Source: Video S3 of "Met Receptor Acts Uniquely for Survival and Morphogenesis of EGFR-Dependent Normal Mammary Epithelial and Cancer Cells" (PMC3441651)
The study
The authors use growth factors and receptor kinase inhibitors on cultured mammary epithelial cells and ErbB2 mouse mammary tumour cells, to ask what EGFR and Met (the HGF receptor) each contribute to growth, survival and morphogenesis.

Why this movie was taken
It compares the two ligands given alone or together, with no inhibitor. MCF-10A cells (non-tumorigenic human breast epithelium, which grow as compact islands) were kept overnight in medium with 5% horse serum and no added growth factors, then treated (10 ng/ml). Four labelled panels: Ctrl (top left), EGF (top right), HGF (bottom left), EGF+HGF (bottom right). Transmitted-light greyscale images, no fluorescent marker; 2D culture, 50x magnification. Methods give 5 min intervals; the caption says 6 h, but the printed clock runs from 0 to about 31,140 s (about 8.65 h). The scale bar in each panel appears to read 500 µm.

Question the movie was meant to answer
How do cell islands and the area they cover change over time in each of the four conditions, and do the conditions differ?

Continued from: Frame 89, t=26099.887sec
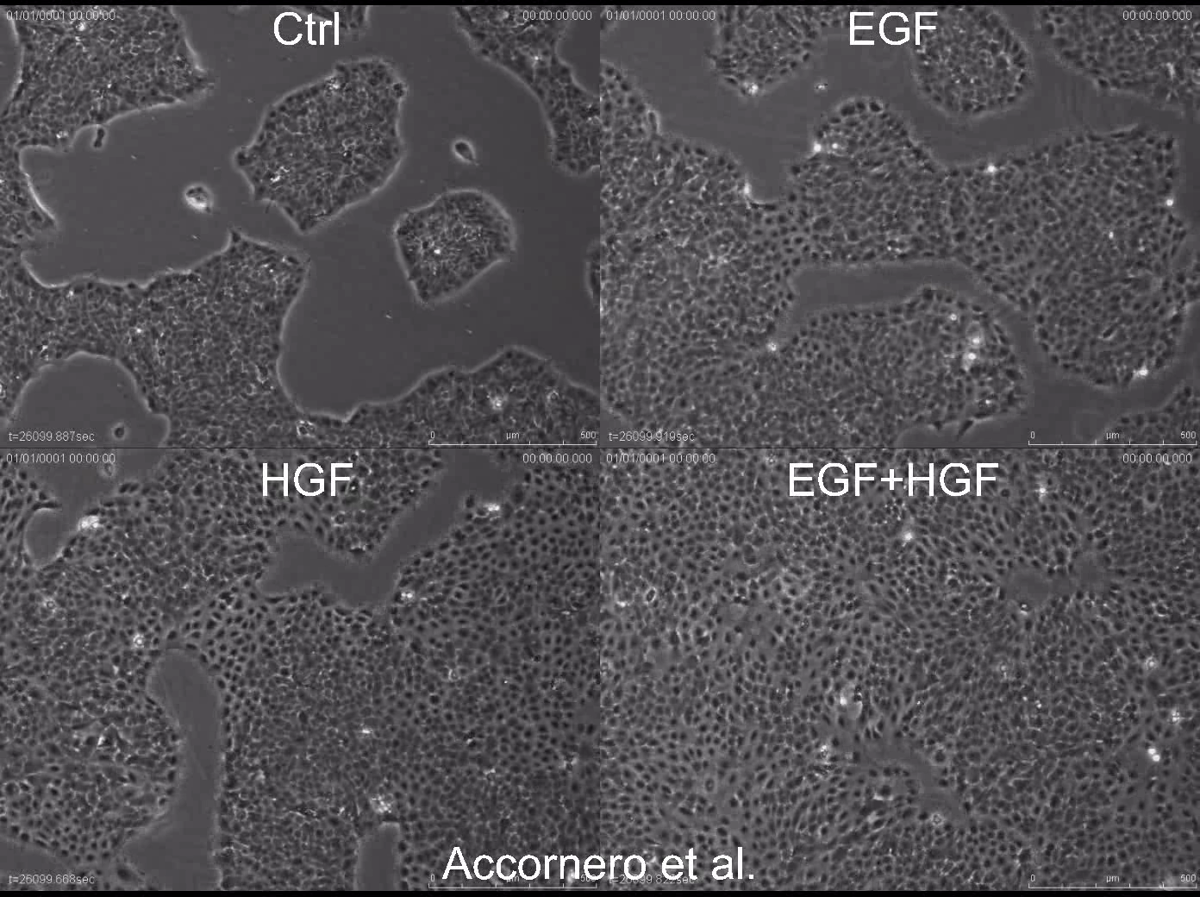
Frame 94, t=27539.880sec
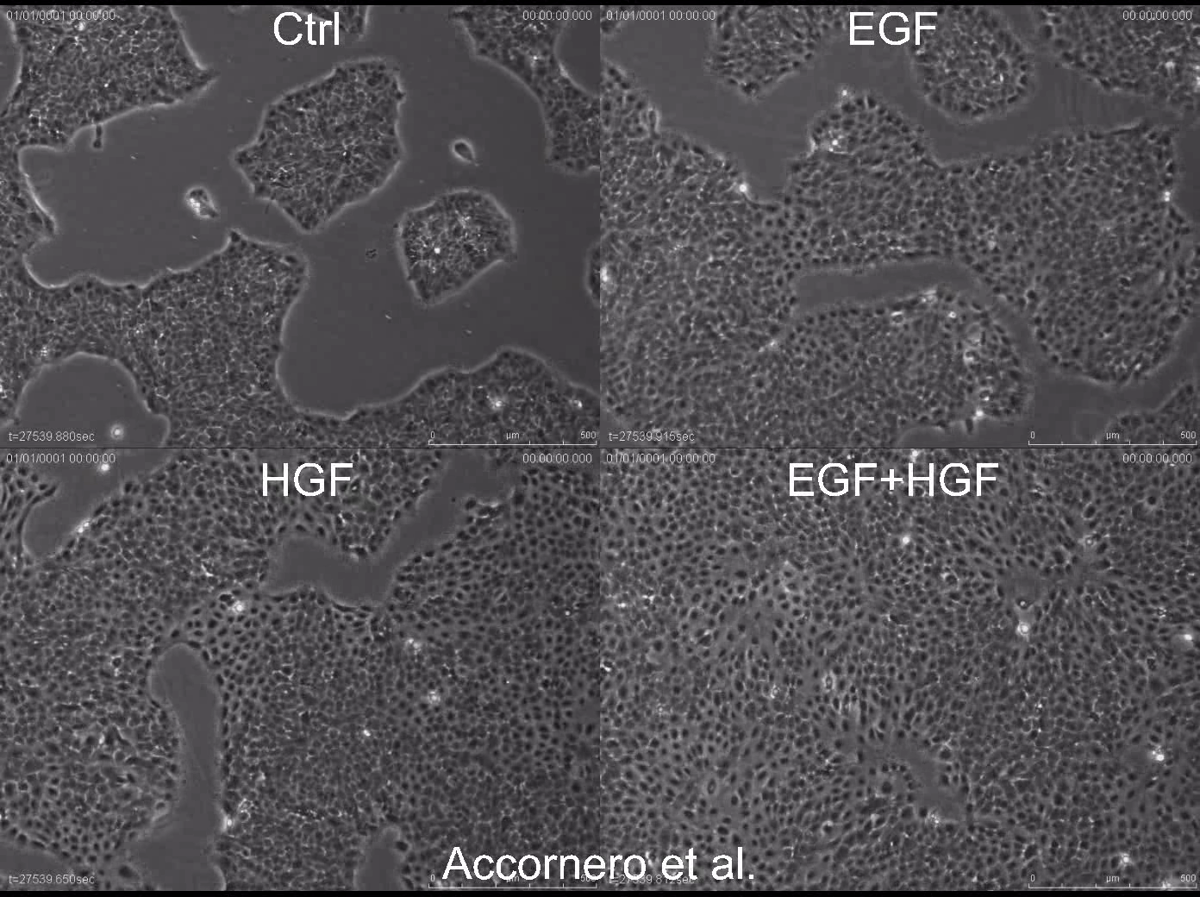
With both ligands, the sheet nearly finishes closing its trapezoid gap by 459 minutes. Cells cover most of the outer remnant, while the inner one shrinks only slightly around its rounded cell. Neighbours several rows deep are elongated and point toward these remnants. That favours crawling with traction passed through junctions over purse-string closure alone, which would tend to stretch rim cells along the edge. Another cell rounds and brightens just behind the inner rim without opening a hole, and the larger pocket barely changes.

With HGF, the side inlet's pinched neck widens again as the bright cluster beside it shrinks and shifts, so no separate pocket forms. Rounding cells there probably lost adhesion, letting tension pull the margin back. The corridor and upper open space show no lasting closure.

With EGF, the slit narrows by about another fifth and its tapered end fills, while much of the bright cluster in the lower island fades. Control islands keep their area, although the smallest draws its lower margin inward, and an isolated cell in one bare space, flattened until now, rounds up quickly.

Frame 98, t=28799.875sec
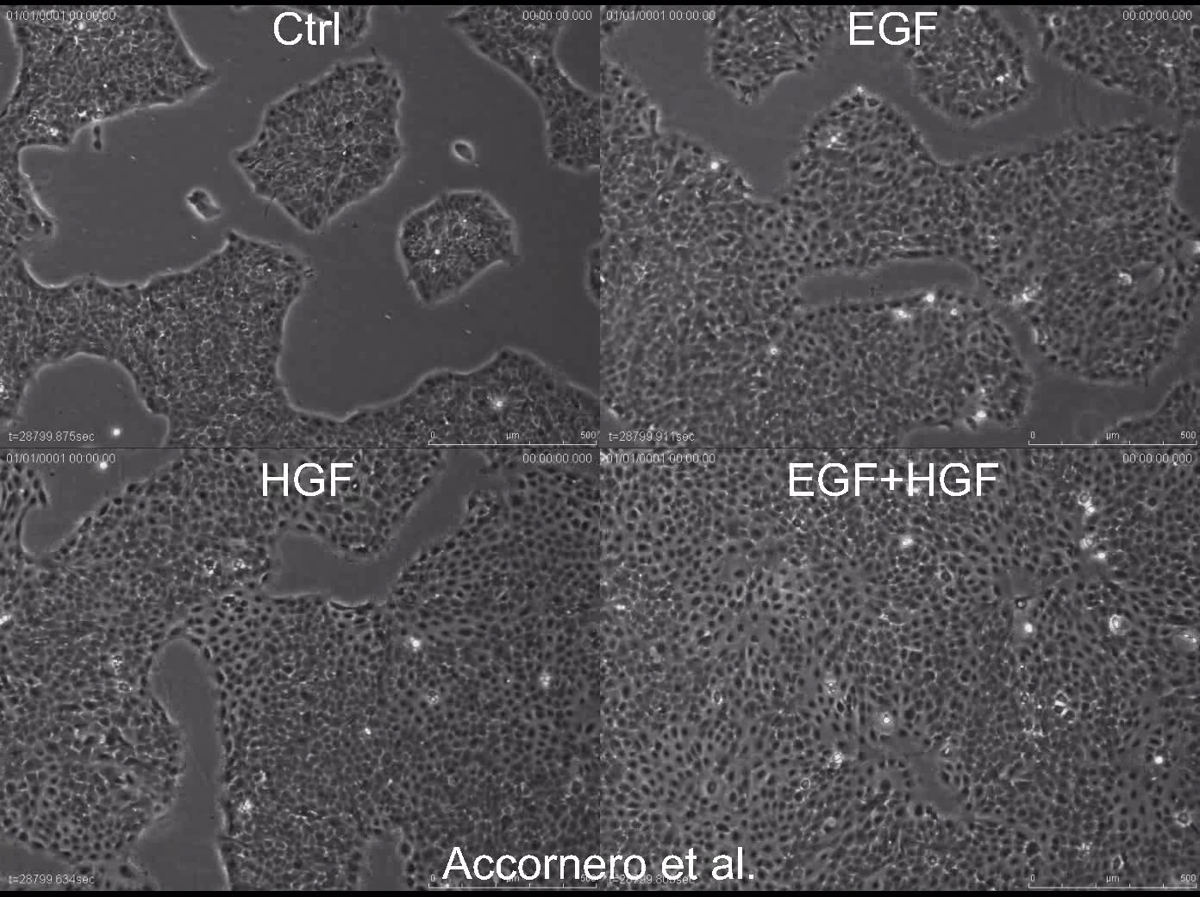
With both ligands, the sheet is reaching confluence, and rounding of individual cells is now more obvious than advance. By 480 minutes the outer trapezoid remnant is essentially closed, while the inner one and the larger pocket shrink little. Near the closed end, one cell brightens first and several others round up beside it, staying round for about 10 minutes without opening a hole. Elsewhere in the sheet, a ringed cell progressively rounds and brightens. Mitotic entry is a plausible reading after hours of growth factor, but extrusion or death is equally possible because no daughters are resolved.

With HGF, the bright clusters beside the side inlet and corridor disperse without clear closure. The lower rim of the upper open space draws back slightly into a smooth curve, probably under edge tension.

With EGF, the slit loses about a third of its area even though bright cells gather on its rim, and the channel leading from it between the lower and right-hand islands narrows almost to contact. Control islands keep their area. The isolated control cell that rounded up stays a compact bright ball for the rest of the interval, as a cell in mitosis would.

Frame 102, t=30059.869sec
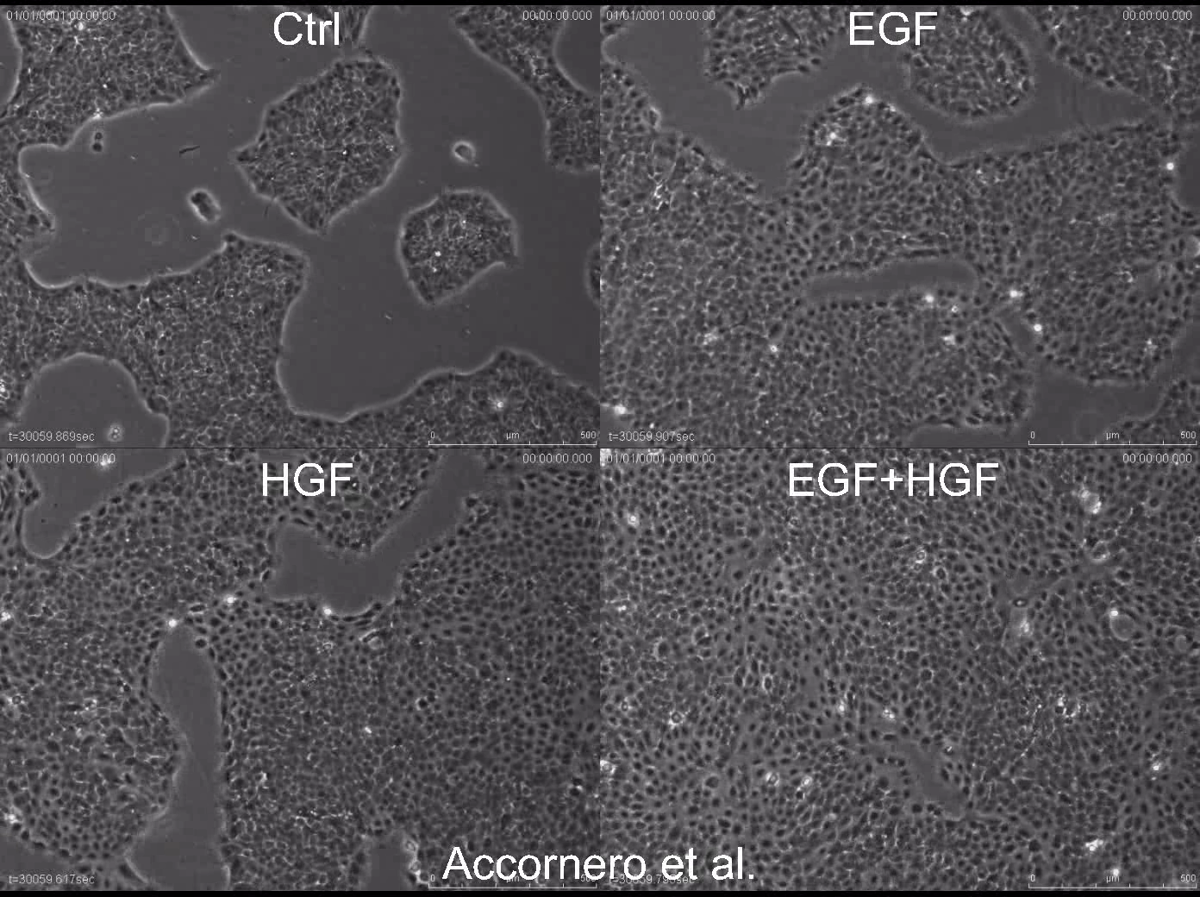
With both ligands, the epithelium is now close to confluent, and rounding cells change faster than its area. By 501 minutes the larger pocket and inner trapezoid remnant shrink very little. A bright cell in the upper sheet, already rounded for most of an hour, fades to a thin dark streak without leaving a gap, while neighbours become ringed. So long a rounding followed by no visible daughters fits extrusion or death better than division. Another cell turns from ringed to bright and, within one frame interval, swells a smooth oval beside its compact bright body; that too looks more like a dying cell or a blister than mitosis.

A clear division occurs without added ligand: the isolated control cell, a bright ball since about 465 minutes, splits into two touching cells near 485 minutes, which then dim and begin to spread. Control islands keep their area.

With HGF, cells round up at the corridor's blind end, on the bridge and along the upper space's lower rim. The bridge holds, but that rim draws back and the space widens. With EGF, the lower island makes contact with the right-hand one, enclosing the slit, while bright cells gather at the junction.

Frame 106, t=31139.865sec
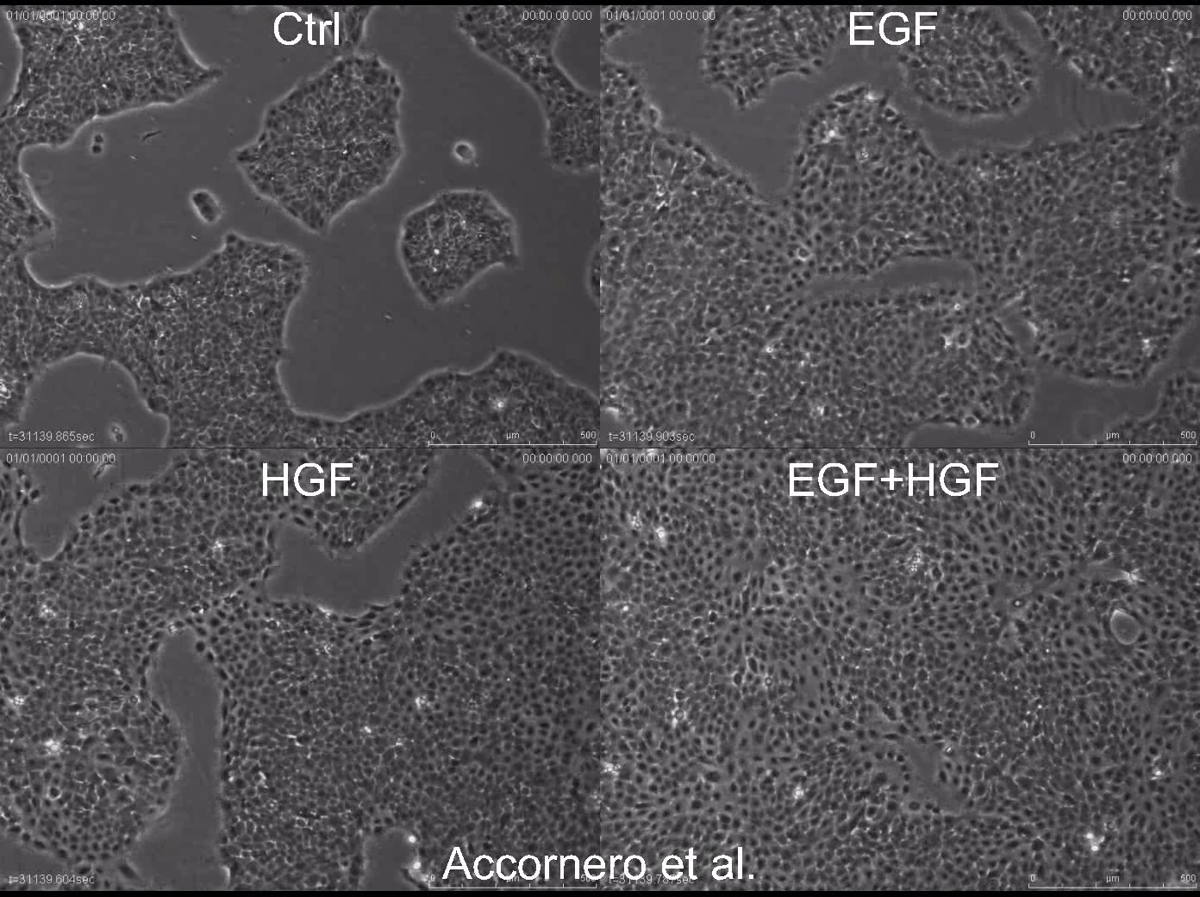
By 519 minutes, all three ligand-treated epithelia are cohesive and spread, but only those given EGF are still closing gaps. With both ligands, the thin larger pocket and the inner trapezoid remnant alone stay open. The bright cluster beside the closed trapezoid arm flattens or is lost without leaving a hole. The smooth oval beside a bright cell keeps growing, to about 90–100 µm or some three cell diameters, as the bright body fades, which suggests a dying cell or a fluid-filled blister rather than division.

With HGF, most rounded cells on the bridge and along the rims disappear and the bridge holds, but the corridor and upper space remain about twice as large as at 330 minutes. With EGF, the enclosed slit narrows further as its rim cells flatten or detach. Control islands hold their area, and the newly divided pair keeps re-spreading.

Overall, HGF gives fast collective spreading without scattering but ends with partial retreat; EGF starts more slowly, pauses, then expands to the end; unstimulated islands spread early and then mainly remodel. The pair ends nearest confluence, but unequal starting gaps leave its added benefit unproven.

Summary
MCF-10A islands expand when rim protrusion, probably driven by Rac and PI3K downstream of Met or EGFR, outweighs edge tension while cell–cell junctions keep the sheet together. All four conditions began as compact islands, and all, including controls, relaxed and spread in the first 39 minutes. By 108 minutes free edges advanced at about 17–20 µm per hour with HGF, alone or paired, 13 with EGF and 5–7 in controls. Islands fused under both HGF conditions from about 159 minutes. HGF alone covered most of its field by 330 minutes, then partly retreated: its corridor and upper space roughly doubled in area by 519 minutes. The pair kept closing gaps to near confluence.

EGF islands spread until about 159 minutes, paused until about 255, then advanced to the end. The triangular island touched the large sheet by 159 minutes, fused with the right-hand island by 390, and the lower island reached it by about 500. Controls joined neighbours by 108–159 minutes and then held their area. No condition scattered.

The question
The conditions differ, and the movie answers this partly. Covered area rose from about 53 to 61% of the field in controls, almost all by 159 minutes; from 57 to 90% with EGF, in two phases; from 62 to 96% with HGF by 330 minutes, falling back to 93%; and from 63% to nearly all with both. HGF and the pair spread at similar speed early, so EGF's clearest addition is that the paired sheet does not retreat. In retinal pigment epithelium, HGF and EGF together drive migration synergistically (PMC3447816). Here each condition is one field with different starting gaps, so additivity or synergy is not established. The movie also cannot fully separate migration, spreading and division.

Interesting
1. *HGF sheets fall back, EGF sheets resume.* After 330 minutes HGF margins withdraw into smooth curves, often beside rounded cells, while EGF sheets advance. Met signalling may fade, since in many cells HGF sends Met for degradation (PMC10622846), leaving edge tension unopposed. The pattern is clear in this field, the cause a guess. Test: re-add HGF or add EGF at 5 hours, and follow phospho-Met, phospho-EGFR and phospho-ERK.

2. *Expansion by lower packing.* Cells in HGF sheets become more widely spaced yet remain joined. In MDCK islands HGF likewise enlarged cells without extra proliferation and lowered intercellular tension (PMC5379206). I am moderately sure of the spacing, less of the mechanism. Test: count labelled nuclei per area with and without a division blocker, and measure junction recoil after laser cutting.

3. *Bright rounded cells are not one thing.* Two isolated control cells each rounded for about 20–25 minutes and split in two, so mitosis occurs without added ligand. In the EGF+HGF sheet, one cell stayed round for most of an hour and vanished, and two bright cells gained smooth round areas about 90 µm across, more like death, extrusion or blistering. Such cells are commonest late with both ligands. Test: a histone reporter with a live caspase sensor.

